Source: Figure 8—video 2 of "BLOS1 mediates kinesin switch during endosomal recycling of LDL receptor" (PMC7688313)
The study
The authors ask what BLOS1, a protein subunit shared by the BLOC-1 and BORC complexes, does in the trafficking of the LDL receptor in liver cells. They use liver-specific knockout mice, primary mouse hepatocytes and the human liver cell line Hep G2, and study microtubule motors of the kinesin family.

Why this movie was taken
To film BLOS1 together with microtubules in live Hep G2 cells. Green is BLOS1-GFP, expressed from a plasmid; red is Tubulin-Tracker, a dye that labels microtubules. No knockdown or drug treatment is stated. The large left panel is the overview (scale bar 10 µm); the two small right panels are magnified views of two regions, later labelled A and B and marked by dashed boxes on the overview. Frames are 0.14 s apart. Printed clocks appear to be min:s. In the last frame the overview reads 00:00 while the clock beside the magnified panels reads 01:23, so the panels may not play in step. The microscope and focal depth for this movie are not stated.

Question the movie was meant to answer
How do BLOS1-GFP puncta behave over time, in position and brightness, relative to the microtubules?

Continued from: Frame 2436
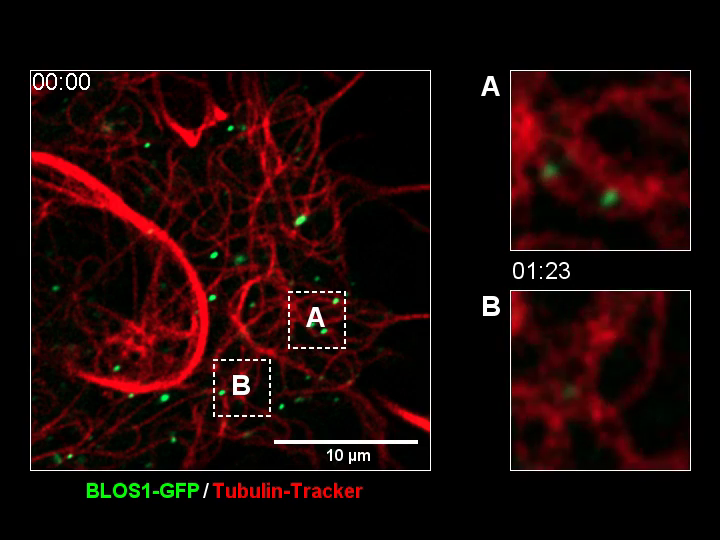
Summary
Hep G2 cells move endosomes and lysosomes along microtubules with kinesins and dynein. In other work, BLOS1 serves BLOC-1 at recycling endosomes and BORC at lysosomes. Here, BLOS1-GFP marks discrete puncta, probably such carriers, in a looping microtubule mesh. Over 83 s, a large outer punctum and several near the thick bundle barely moved, while peripheral puncta shifted, vanished or appeared. One hovered beside a long strand, attached at about 16 s and let go at 25 s.

The magnified views replay the same interval. In region A, carriers made submicrometre excursions, including opposite movements at 61–79 s. In region B, the first punctum left the crop by 7 s and stalled just outside. A second, distinct carrier ran about 3 µm inward at 12–19 s, partly beside a microtubule loop, reversed near a junction at 24–26 s, shuttled along a strand at 28–38 s, made another excursion at 41–44 s, and was lost by 57 s. Microtubules bent and rearranged throughout.

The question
The movie answers this partly. BLOS1-GFP puncta alternate between holding and short, reversible shifts; the two carriers followed longest in region A wander only about half a micrometre in 20 s, as expected for confined motion. Proximity alone proves little: about 35–45% of puncta lie within 0.13 µm of a resolved microtubule, against 35% of random points nearby. The better evidence for track use is the region B run at 12–19 s, its shuttling at 28–38 s, and the capture at 16 s. Contacts were often brief (region A, 40–57 s). Brightness flickers within seconds, independently between neighbours and often with recovery in place, which favours vertical movement. Beneath it, many puncta fade gradually while tubulin does not, which fits bleaching, though slow BLOS1 loss is not excluded. Faint intervals break identity, and without a comparison condition the movie cannot show motor dependence or a role for BLOS1.

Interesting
1. A carrier in region B lingers and reverses near a microtubule junction (18–44 s). Junctions might be places where carriers switch motors or tracks. My confidence is low, because this is one interrupted trajectory. Fast volumetric tracking, microtubule polarity mapped with EB1 comets, and kinesin or dynein inhibition would test it.

2. Some puncta hold for the whole movie while small peripheral ones turn over. They could be different organelles, such as lysosomes and recycling endosomes, or different states of one; the nine-second capture on the long strand shows that a mobile punctum can become a held one. The contrast is clear, its meaning uncertain. LAMP1, Rab11 and LDL receptor could be imaged together with BLOS1 tagged at its own gene, which would also exclude overexpression aggregates.

3. The microtubule loops bend within seconds, but carrier steps in region A follow neither each other nor the local strands overall, and are two to four times larger. Carriage by moving tracks is therefore probably minor at this timescale. I am fairly confident for region A, less so over the whole 83 s. Actomyosin inhibition or microtubule stabilisation would test it.

